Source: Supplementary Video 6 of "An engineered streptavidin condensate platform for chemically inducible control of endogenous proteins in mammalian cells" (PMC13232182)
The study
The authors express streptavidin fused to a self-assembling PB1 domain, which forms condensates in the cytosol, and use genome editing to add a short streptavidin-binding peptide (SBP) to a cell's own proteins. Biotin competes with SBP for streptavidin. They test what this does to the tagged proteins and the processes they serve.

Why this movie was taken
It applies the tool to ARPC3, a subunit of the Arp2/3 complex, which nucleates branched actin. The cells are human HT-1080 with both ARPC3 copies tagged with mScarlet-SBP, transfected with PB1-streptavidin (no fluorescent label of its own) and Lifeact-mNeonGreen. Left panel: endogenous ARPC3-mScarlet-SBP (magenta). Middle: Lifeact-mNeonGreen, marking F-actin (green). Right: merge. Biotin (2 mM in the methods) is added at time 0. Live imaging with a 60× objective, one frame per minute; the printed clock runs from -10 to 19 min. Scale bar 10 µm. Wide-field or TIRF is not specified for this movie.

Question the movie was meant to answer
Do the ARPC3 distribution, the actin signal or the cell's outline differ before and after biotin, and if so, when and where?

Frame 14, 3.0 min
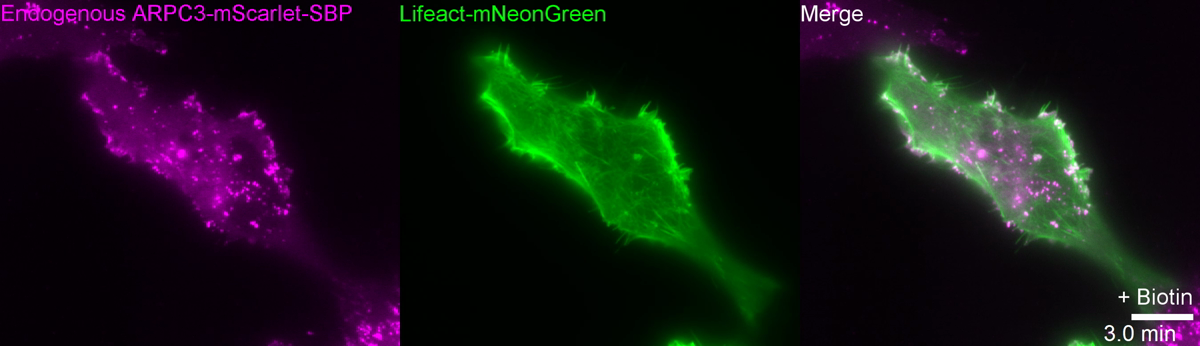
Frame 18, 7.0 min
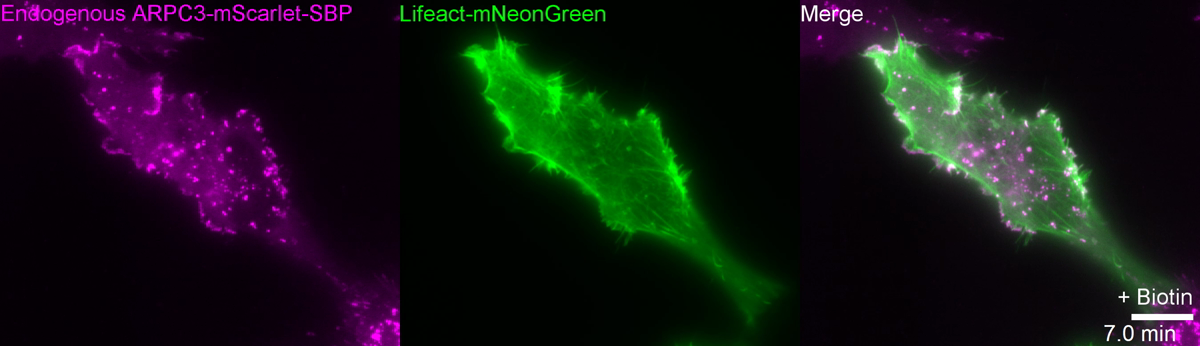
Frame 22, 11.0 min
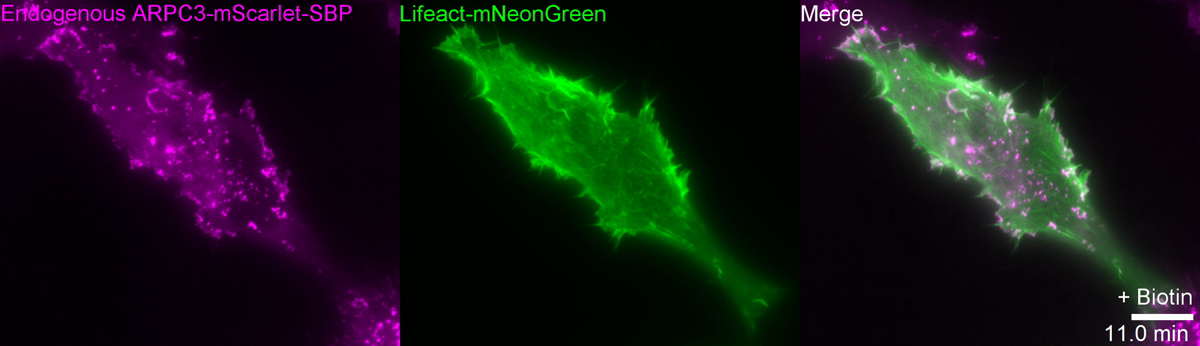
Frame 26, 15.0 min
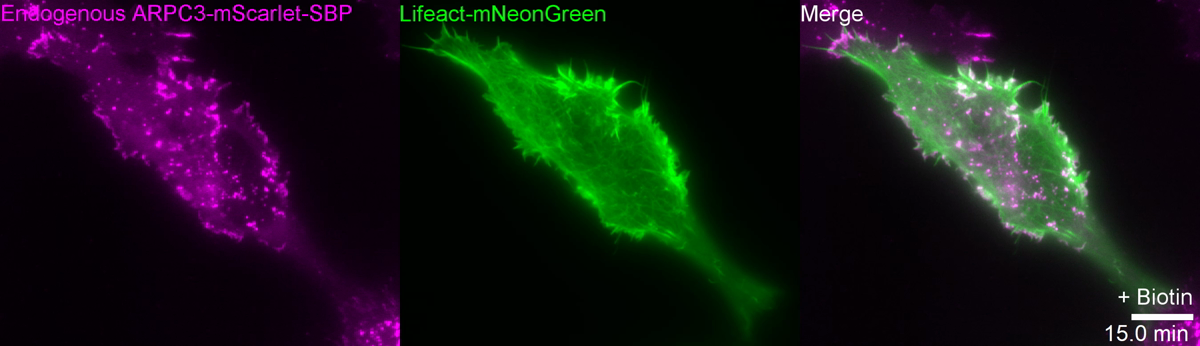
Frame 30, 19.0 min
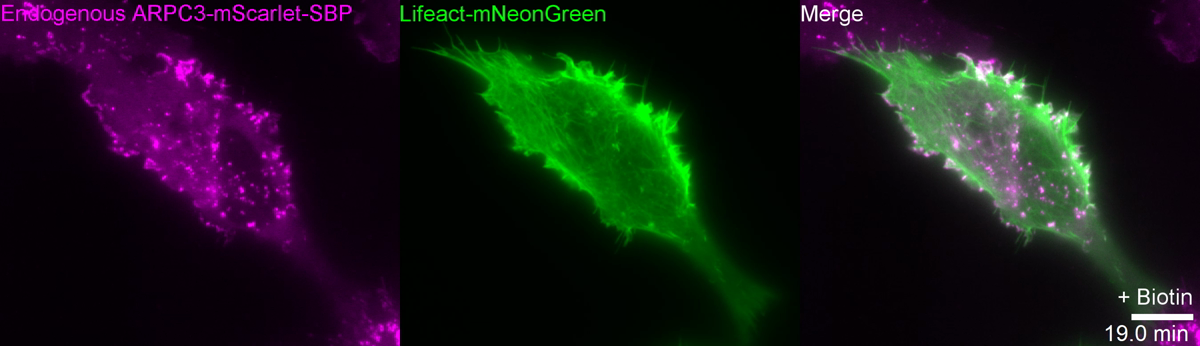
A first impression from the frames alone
Released ARPC3 does not fill the cell evenly: an ARPC3-poor, Lifeact-positive zone has a sharp, fairly straight border lined by ARPC3. Seen: after the central mass empties, diffuse ARPC3 fills the middle and narrow end, but a zone on the puncta-rich side stays darker for ARPC3 while remaining clearly Lifeact-positive. From about 10 min its border sharpens into a line of ARPC3 band and puncta continuing inward from the margin indentation, and it lasts to 19 min. The notes describe the inward band as a fold but do not explain the difference in ARPC3 level across it. Inference: the zone could be (a) a thin lamella beside thick cytoplasm, (b) the nucleus, which should exclude a complex of this size while admitting small Lifeact, (c) a second Lifeact-positive cell pressed against or over the first, the indentation and line being a cell-cell border, or (d) cytoplasm where released complex is bound or excluded. Option (c) would change the area measurement and mean that two cells with different capture states were read as one.

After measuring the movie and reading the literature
The ARPC3-poor zone is probably the cell's nucleus
In the one cell filmed, released ARPC3 stays out of a nucleus-sized patch that resembles the nuclei left dark by large motor proteins in the paper's other movies, so the patch is most likely the nucleus and not a second cell.

No DNA dye, volume marker or z-stack was recorded, so the identity of the dark zone is inferred, and it rests on one ARPC3 cell.

When biotin frees ARPC3 the protein spreads through the cytoplasm but leaves one zone dark. That is real: in frames 15-30 the neighbouring cytoplasm reads 91-112 and the zone 41-47, while Lifeact is not lower inside.

The zone is not an open strip with one straight border. With puncta suppressed, ARPC3 is higher on the left, top, right and tail sides in 16 of 16 frames after release. It covers about 19 x 8 µm in two lobes at one threshold. Before biotin it is already darker than the left and right sides in 11 of 11 frames, but than the top in 7 and the tail in none, so only part of the outline can be claimed then.

A nucleus fits best. Arp2/3 is described as mainly cytoplasmic. In 4 of 4 other movies with a large released protein, dynein or KIF5B, a dark oval stays beside the former condensate, with nucleus-to-surround ratios of 0.26-0.49 on usable frames against 0.33-0.46 here. The small cargo SBP-YFP, in one movie, is dim there at first and then fills it. That pattern suggests exclusion by size, which was not tested for ARPC3.

The second-cell reading failed its test. Lifeact at the border is 0.95-1.05 of its flanks in 16 of 16 frames, whereas the same method sees a cortex 1.29-1.90 times the interior at the true cell edge. The worry that two cells were measured as one is not supported. A thin lamella should darken towards the margin, but ARPC3 rises there at the right rim and tail, also relative to Lifeact.

Some measurements go against a simple nucleus. Relative to Lifeact the top rim is distinct in only 6 of 16 frames, the lower lobe is less dark than the upper in 15 of 16, the shape is long, and the paper's anti-ARPC3 staining is bright at the cell centre. I put the nucleus at about 85%.

The ARPC3 line is a later, separate event: weak at 11-13 min, clear from 14 min (144 against 94), with Lifeact rising at the same place. It may be a fold or a row of puncta; one event cannot decide.

The paper does not discuss the zone in the passages read. Its Methods exclude the nucleus from cytoplasmic ROIs, and Fig. 4b shows the zone faintly. The finding is ordinary.

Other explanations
Thin lamella (a), about 7%: predicts a steady fall to the edge. ARPC3 instead rises at the right rim in 16/16 frames and at the tail in 16/16, also relative to Lifeact. For it: the top rim is distinct in ratio in only 6/16. Lifeact is not a volume marker.
Second Lifeact cell (c), about 3%: predicts a cortical peak or gap in Lifeact along the border. Lifeact at the border over its flanks is 0.95-1.05 in 16 of 16 frames, while the same alignment on the real cell edge finds a cortex 1.29-1.90 times the interior in 16 of 16. A thin overlap lying in another focal plane is not excluded.
Other ARPC3-excluding body or cytoplasm (d), about 5%: not excluded without a DNA dye.
Pure artefact, under 1%.
Late line: ruffle or fold from the indentation about 65%, row of perinuclear puncta beside the nucleus about 35%; not tested against chance alignment.

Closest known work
PMC5089780 (opened), nearest: says Arp2/3 is predominantly cytoplasmic at steady state; tagged ARPC1/P40 was cytoplasmic in uninfected insect cells. Same: tagged subunit out of the nucleus. Differs: insect cells, transient expression, not endogenous ARPC3.
PMC13232182 (opened): source; same cell, zone unmarked, ROIs avoid the nucleus.
PMC10104780 (opened): WASP-ARP2/3 acts in the nucleus after DNA damage, so exclusion need not be absolute; no live ARPC3 level in the passages read.
PMC12234719 (not opened, listed): light-controlled condensate store and release.
Left as new: only that freshly released endogenous ARPC3 did not visibly fill this zone within 19 min in one cell, which is expected.

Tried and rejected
Automatic thresholding found no closed outline before biotin, and the tail was not brighter than the upper lobe in any of 11 pre-biotin frames: the earlier statement that a closed oval predates biotin is withdrawn. Filament continuity judged by eye was replaced by the border-profile test with the cell edge as positive control. Control ROIs: fixed ones drifted in the DYNC1H1/RAB5A movie (ratio 0.75 at frame 67) and the RAB7A reference was misplaced at frame 30 (0.88); the minimum-seeking ROI then jumped off the cell interior in the RAB5A movie at frames 40-67 (0.10-0.27). All of these are dropped. Minimum-seeking ratios are biased low. The zone's fall from 55 (frame 14) to about 44 is as well explained by clearing condensate haze as by export.

